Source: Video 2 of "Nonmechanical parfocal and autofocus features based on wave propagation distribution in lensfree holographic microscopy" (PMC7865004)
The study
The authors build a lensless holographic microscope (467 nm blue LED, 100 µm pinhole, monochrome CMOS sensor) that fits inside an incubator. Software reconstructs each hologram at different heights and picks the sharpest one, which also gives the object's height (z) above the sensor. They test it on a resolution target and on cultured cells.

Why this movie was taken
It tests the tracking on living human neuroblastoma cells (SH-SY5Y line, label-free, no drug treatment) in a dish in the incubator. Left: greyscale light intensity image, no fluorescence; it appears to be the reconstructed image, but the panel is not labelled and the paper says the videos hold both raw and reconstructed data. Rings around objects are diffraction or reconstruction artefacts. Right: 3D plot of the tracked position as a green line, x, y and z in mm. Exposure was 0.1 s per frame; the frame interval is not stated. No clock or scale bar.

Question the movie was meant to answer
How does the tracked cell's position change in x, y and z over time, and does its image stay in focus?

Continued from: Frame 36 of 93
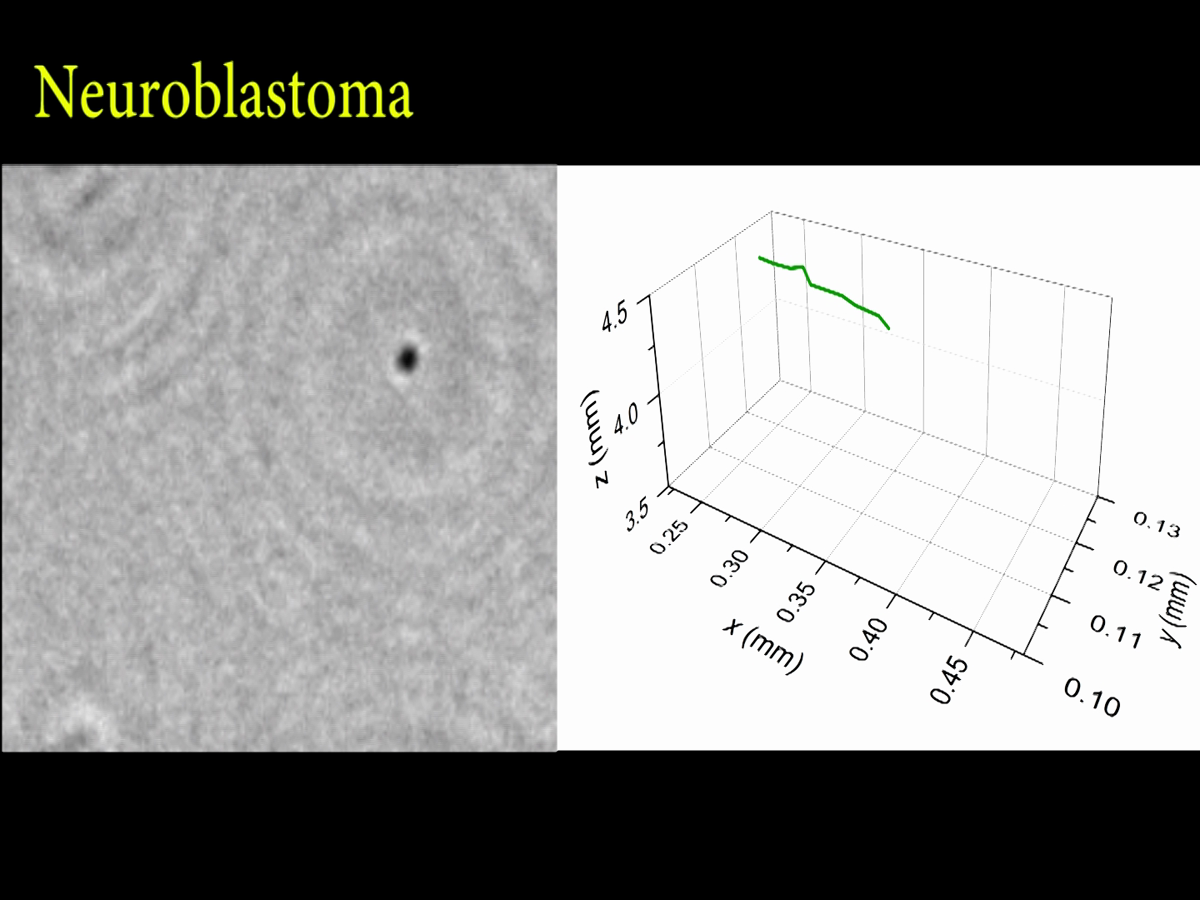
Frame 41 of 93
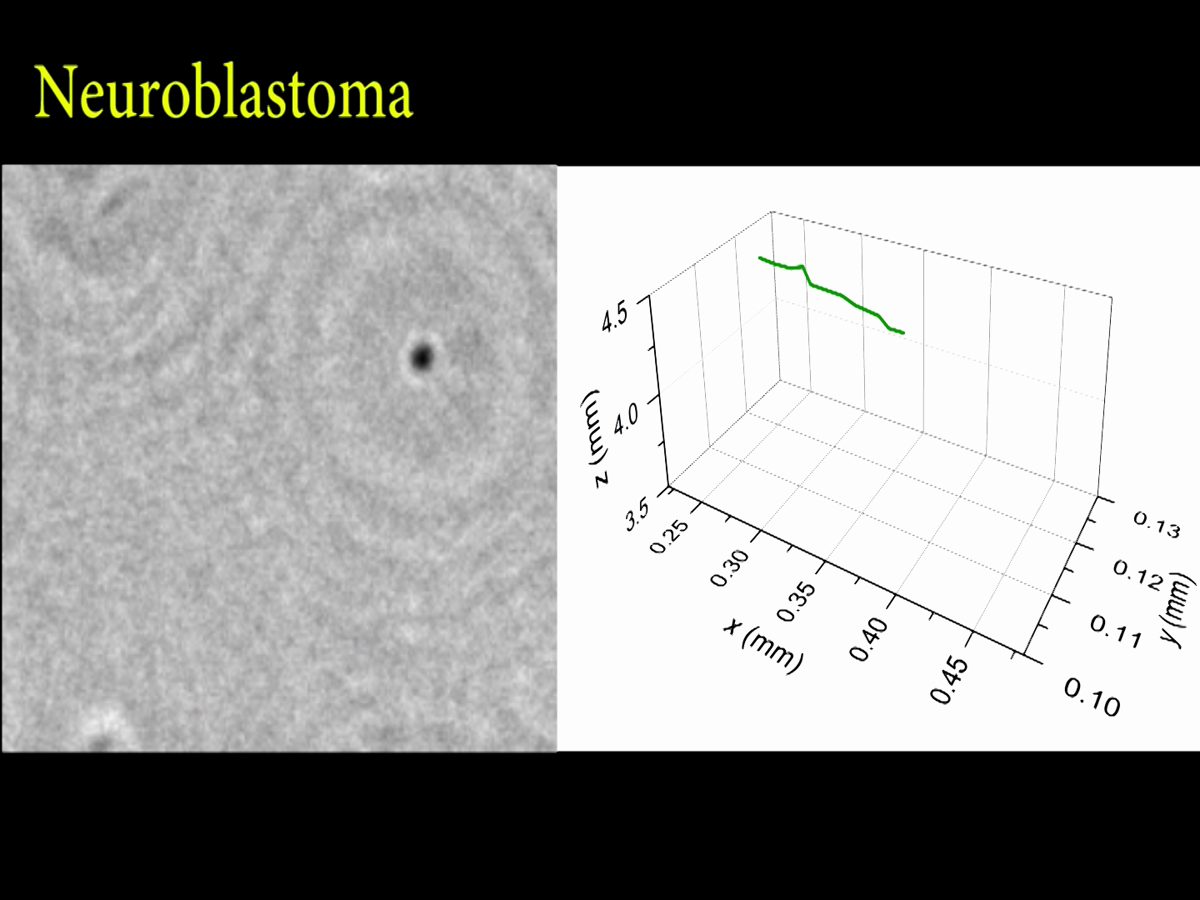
The medium keeps carrying the cell along x at nearly constant height. The new track segment adds 11 to 14 µm, and allowing for about 1 µm of drift across the path, the height is unchanged or up to 30 µm higher, within scatter.

The two blurred bodies again move in roughly the same direction as the cell but farther, each by about 18 µm against the cell's 12 µm. Shared direction with unequal steps fits flow that varies with height or place better than a rigid shift of the dish. Their larger step at frame 36 has shrunk together with the cell's, which supports a missed measurement then rather than a brief surge of one body.

The cell itself moves a little under one diameter, with about 1 µm across its path. It stays sharp, near 14 µm across, and shows no neurites.

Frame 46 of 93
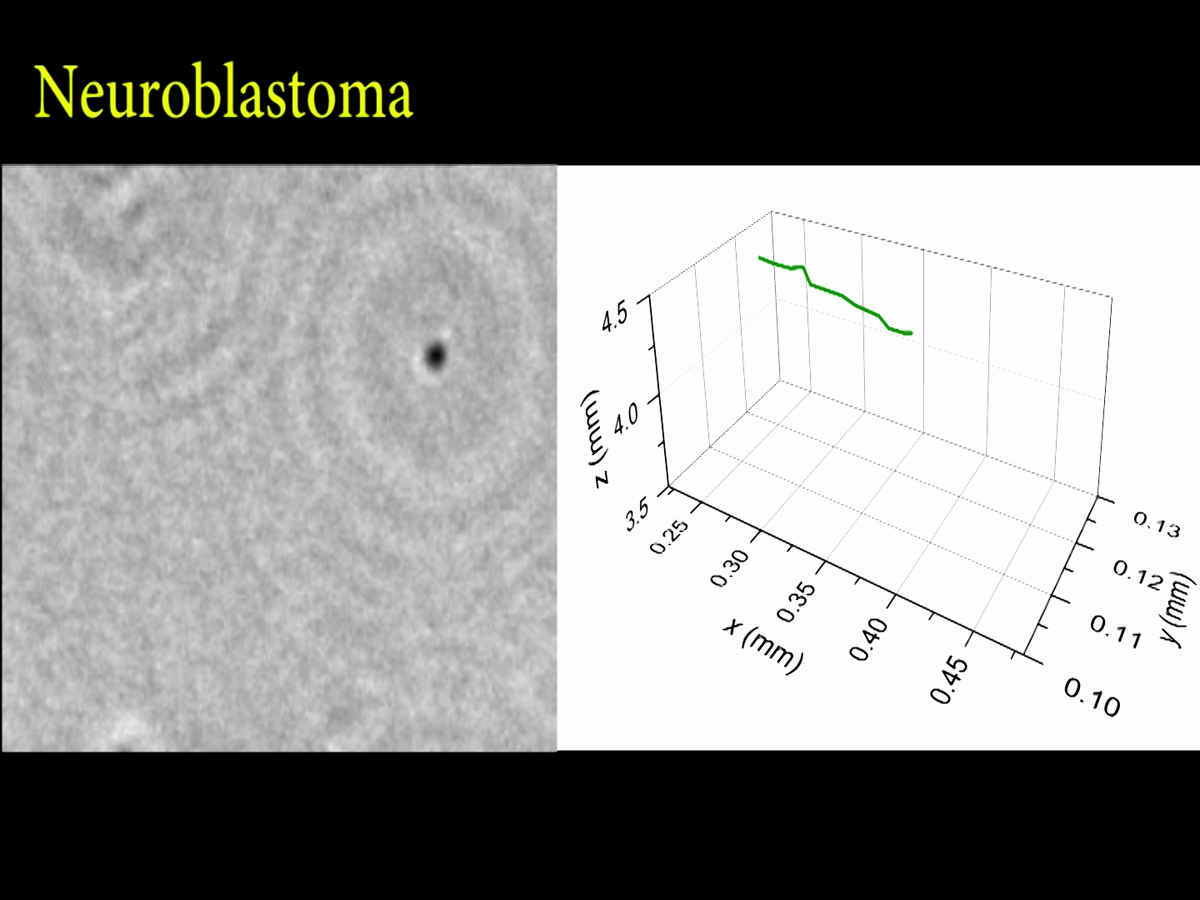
The medium is still carrying the cell along x, with no resolved descent. The new track segment adds about 8 to 10 µm and the cell's image moves 11 µm, slightly less than before, so the cell is slowing gently. The segment runs flatter than the x axis although the cell keeps drifting across its path, which leaves a rise of about 40 to 55 µm in measured height. The cell cannot climb by itself, so scatter in the autofocus or weak upflow is likelier.

The two blurred bodies again travel farther than the cell, by about 18 µm, as at the last update. Their steady pace argues against the whole current dying away, so the cell's slight slowing is probably local to its own part of the flow. One of them also moves a few micrometres toward the cell's path while the cell shifts about 1 µm the other way. Non-uniform flow explains this better than a moving dish. The cell remains compact and sharp, with no visible front, tail or neurite to suggest attachment.

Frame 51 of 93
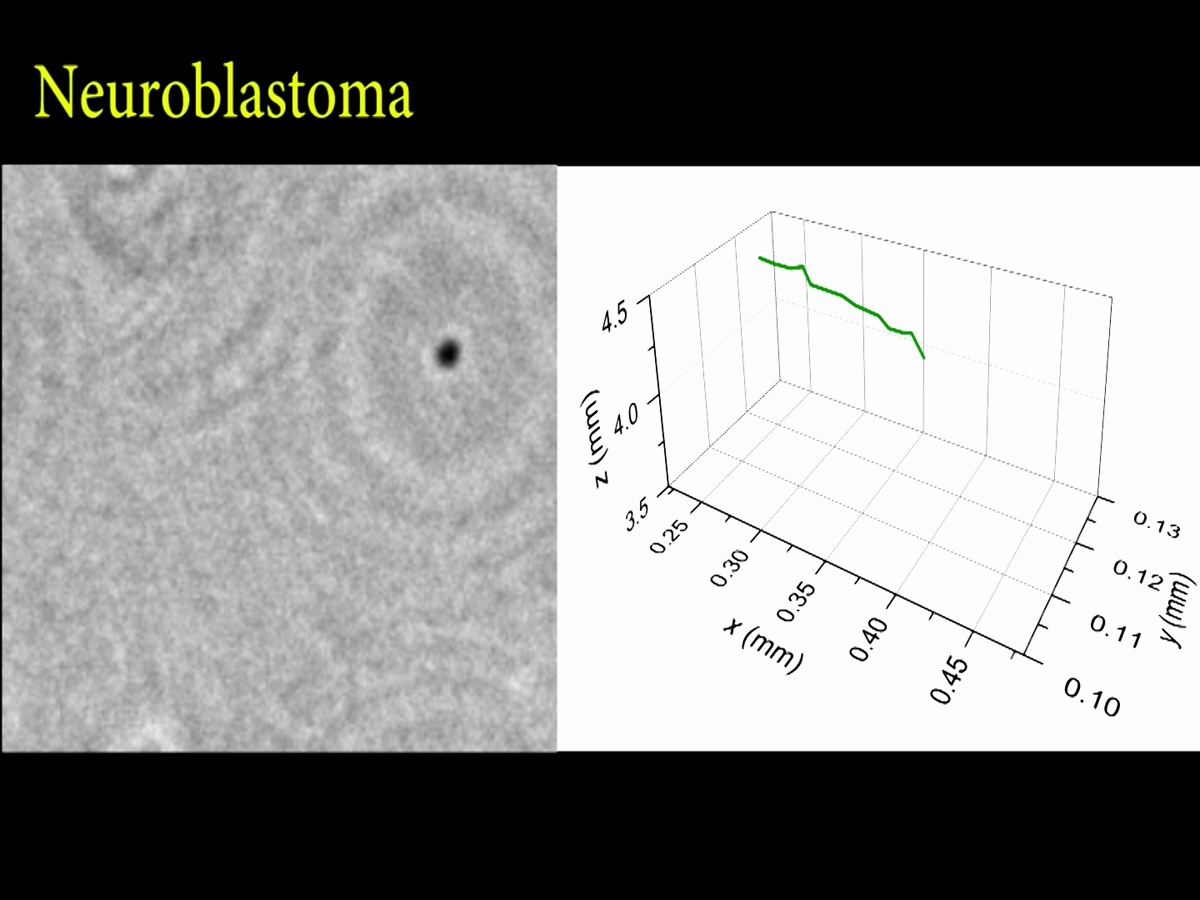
The cell's measured height drops back while the medium carries it on along x. The new track segment adds about 11 µm in x. With drift across the path of a little over 1 µm allowed for, the fall is about 75 µm, much the same as at frame 16, and it again follows an upward reading. It returns the height close to its starting value, so it is better explained by autofocus scatter than by real sinking.

The cell's image advances 10 µm and 1.3 µm across its path. The upper blurred body travels about 17 µm and the lower one somewhat more, in roughly the same direction, supporting shared flow. The cell looks broader, by about a tenth in diameter, but stays compact and sharp. With the one-measurement lag, this broader view belongs to the raised height reading, as expected if the chosen plane lay a little too high. That fits refocusing better than spreading or swelling.

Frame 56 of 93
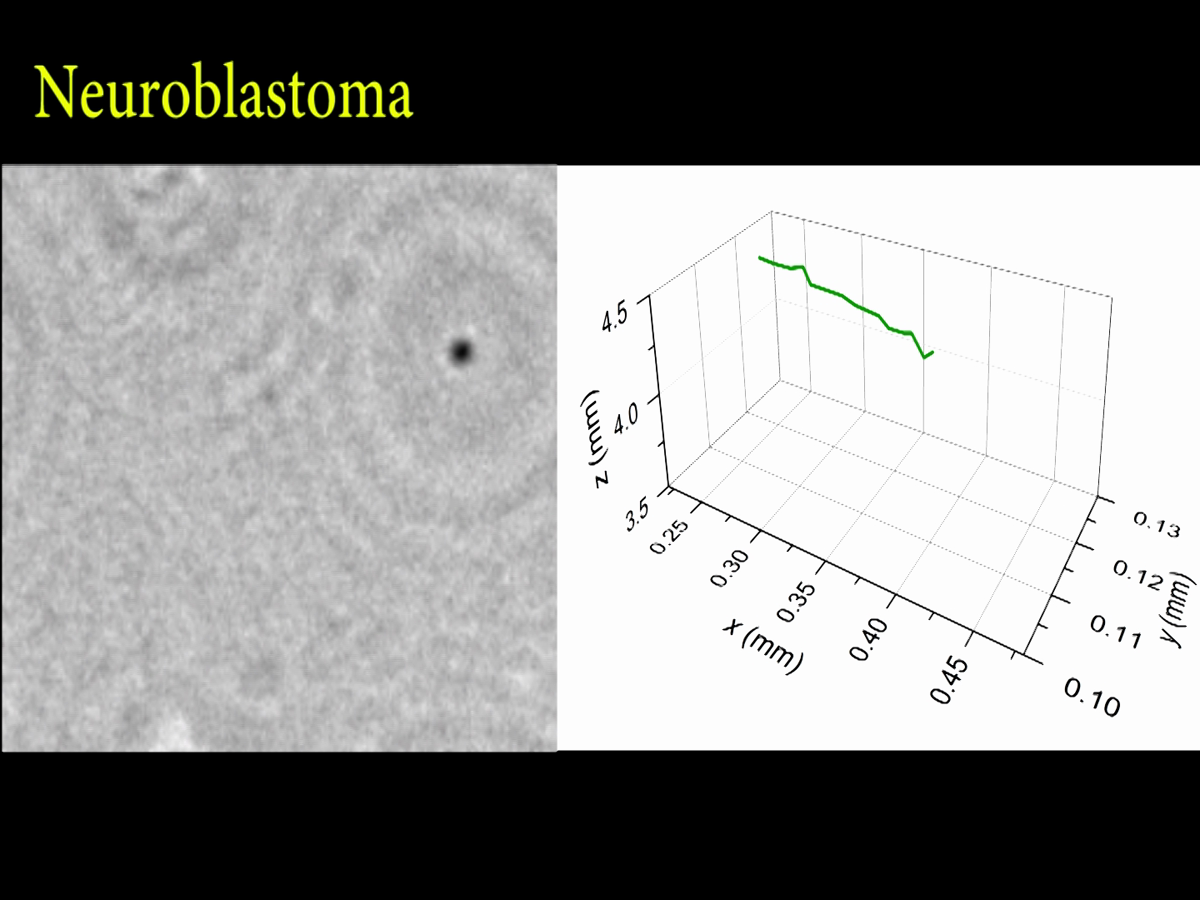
The cell's measured height swings up again, by about 75 to 90 µm with 9 to 11 µm of x travel, undoing the drop at frame 51. A passive cell denser than medium cannot climb on its own, and a pair of equal and opposite jumps is what autofocus scatter would produce; a brief upflow is less likely. The cell is therefore still travelling along x at about the same height as at the start.

The cell's image moves about 11 µm along x and 1.3 µm across. Its body has returned to its usual diameter near 14 µm and is as dark as before. With the one-measurement lag, this view belongs to the lower reading, so its plane seems closer to the cell than the one behind the broader view at frame 51.

The upper blurred body travels about 20 µm, nearly twice as far as the cell, in roughly the same direction, supporting shared, uneven flow. The cell remains compact and without neurites.

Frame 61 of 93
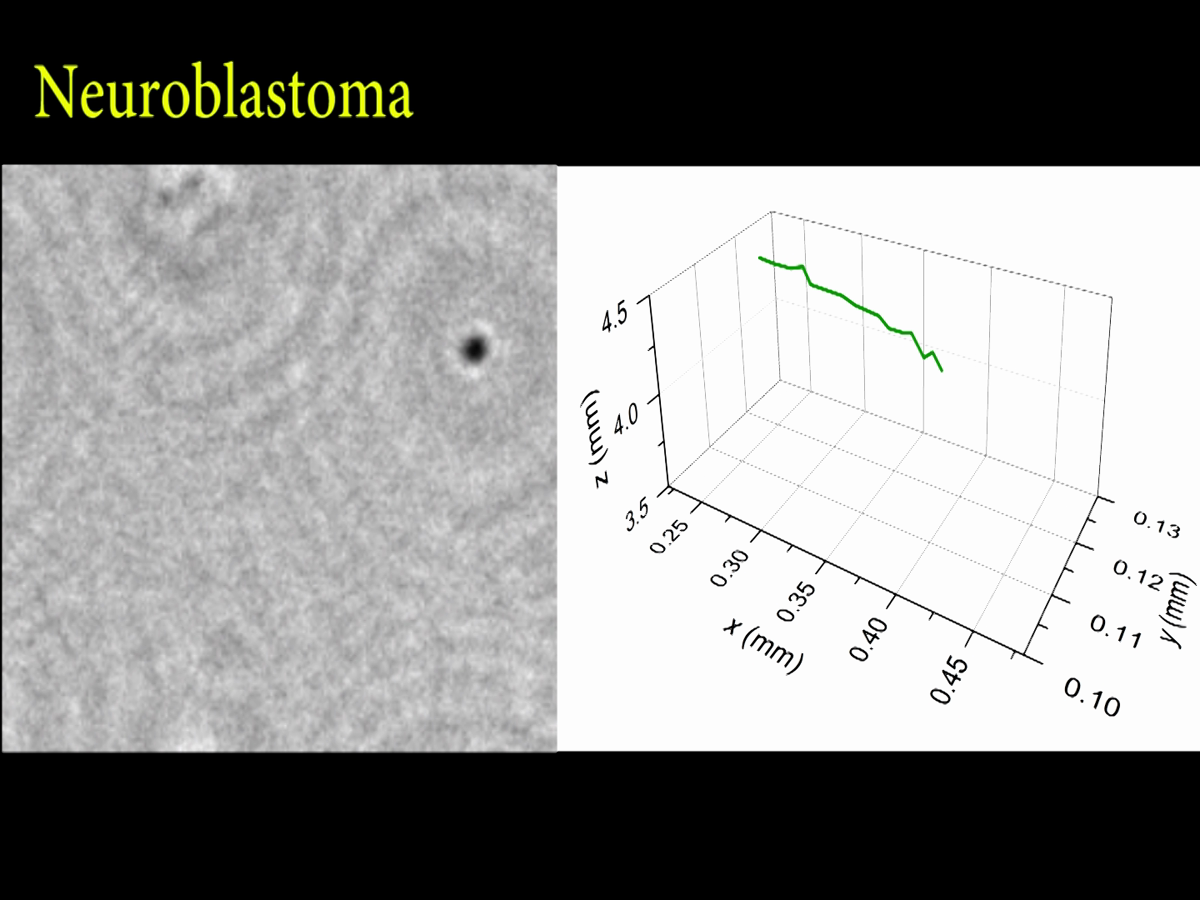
The cell is still being carried along x, with no net descent resolved. The new track segment adds about 9 µm in x and ends at a new low point on the plot. Most of that apparent fall is drift across the path, which has accumulated to over 10 µm since the start and tilts the line downward. The height change itself is a fall of 35 to 45 µm after the larger rise, leaving the cell near its first height.

The cell now looks broader again, nearly 16 µm across, and its edge is still crisp. If the image lags by one measurement, this view belongs to the raised reading, as the broad view at frame 51 did. That pairing favours an autofocus plane set too high over a real climb, and over growth.

The cell's image moves 11 µm, with about 1.4 µm across its path. The upper blurred body moves about 19 µm in a similar direction, consistent with shared flow. The cell shows no neurites or spreading.

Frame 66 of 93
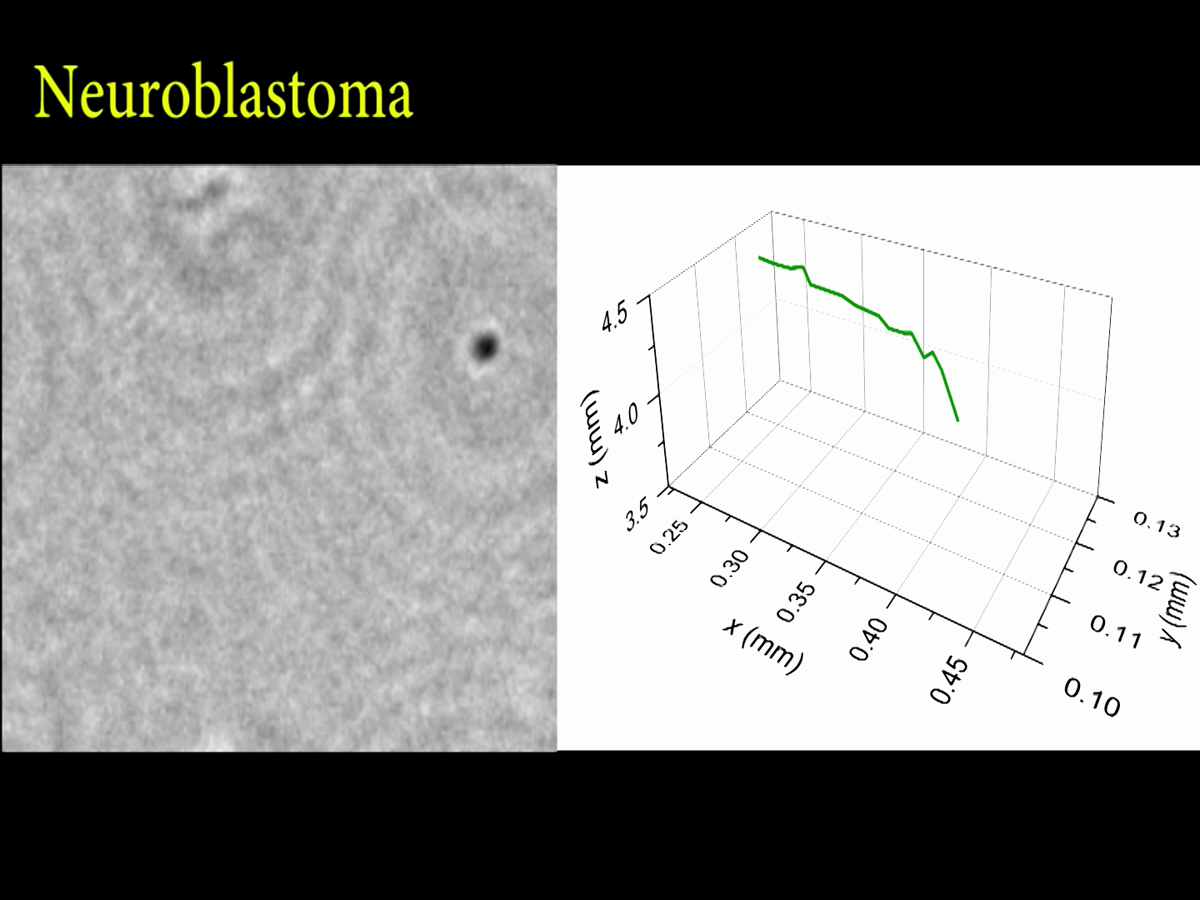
The cell's track now makes its first drop that clearly exceeds the scatter, so the cell may be starting to sink. After drift across the path is allowed for, the new segment is a fall of about 150 to 230 µm with 9 to 15 µm of x travel. Weight alone explains so sudden a step poorly: a cell sinks at a nearly constant terminal speed (neutrophils, which are smaller, at about 1.8 µm per second, PMC2025141), so a fall concentrated in one step needs downflow, a longer interval or a focus error.

The cell's image moves about 9 µm, some two-thirds of its diameter, with little more than 1 µm across its path. Given the lag, this view belongs to the previous step and cannot yet test the drop. The cell is still slightly broad and about as sharp as before.

The blurred neighbour travels about 18 µm, twice as far as the cell, in roughly the same direction, as in shared, uneven flow. The tracked cell remains compact and without visible neurites.

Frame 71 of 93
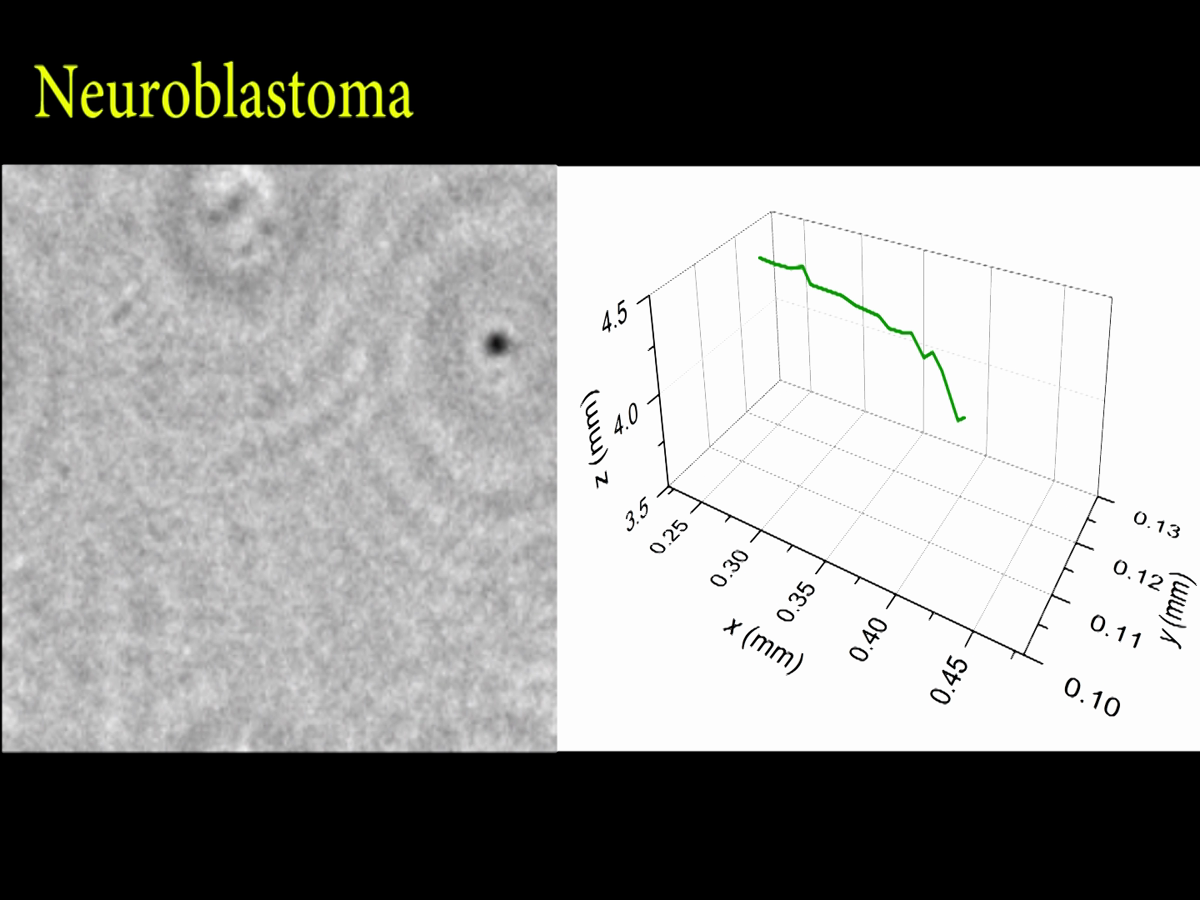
The cell's measured height recovers part of its large drop while the medium still carries it slowly along x. The new track segment adds about 8 to 10 µm in x and barely rises on the plot, but the cell is drifting across its path by about 2 µm per step, which pulls the line down. Allowing for that, the height rises by about 70 to 100 µm, up to half of the fall before it. The cell has no means of climbing, so the drop was probably overshot, leaving a net fall nearer 100 µm.

The image supports some real descent. If it lags by one measurement, this view belongs to the drop. The cell is sharp and back to its usual diameter, and its rings have tightened by about 5 percent in area, as expected for a cell nearer the sensor. The cell moves about 9 µm with 2 µm across its path. Its body is now the most elongated so far, along the direction of travel, about 12 by 16 µm once the stretch of the picture is removed. That could be tumbling of a not quite round cell; no tail or neurite is visible.

The blurred neighbour again travels about twice as far, about 19 µm.

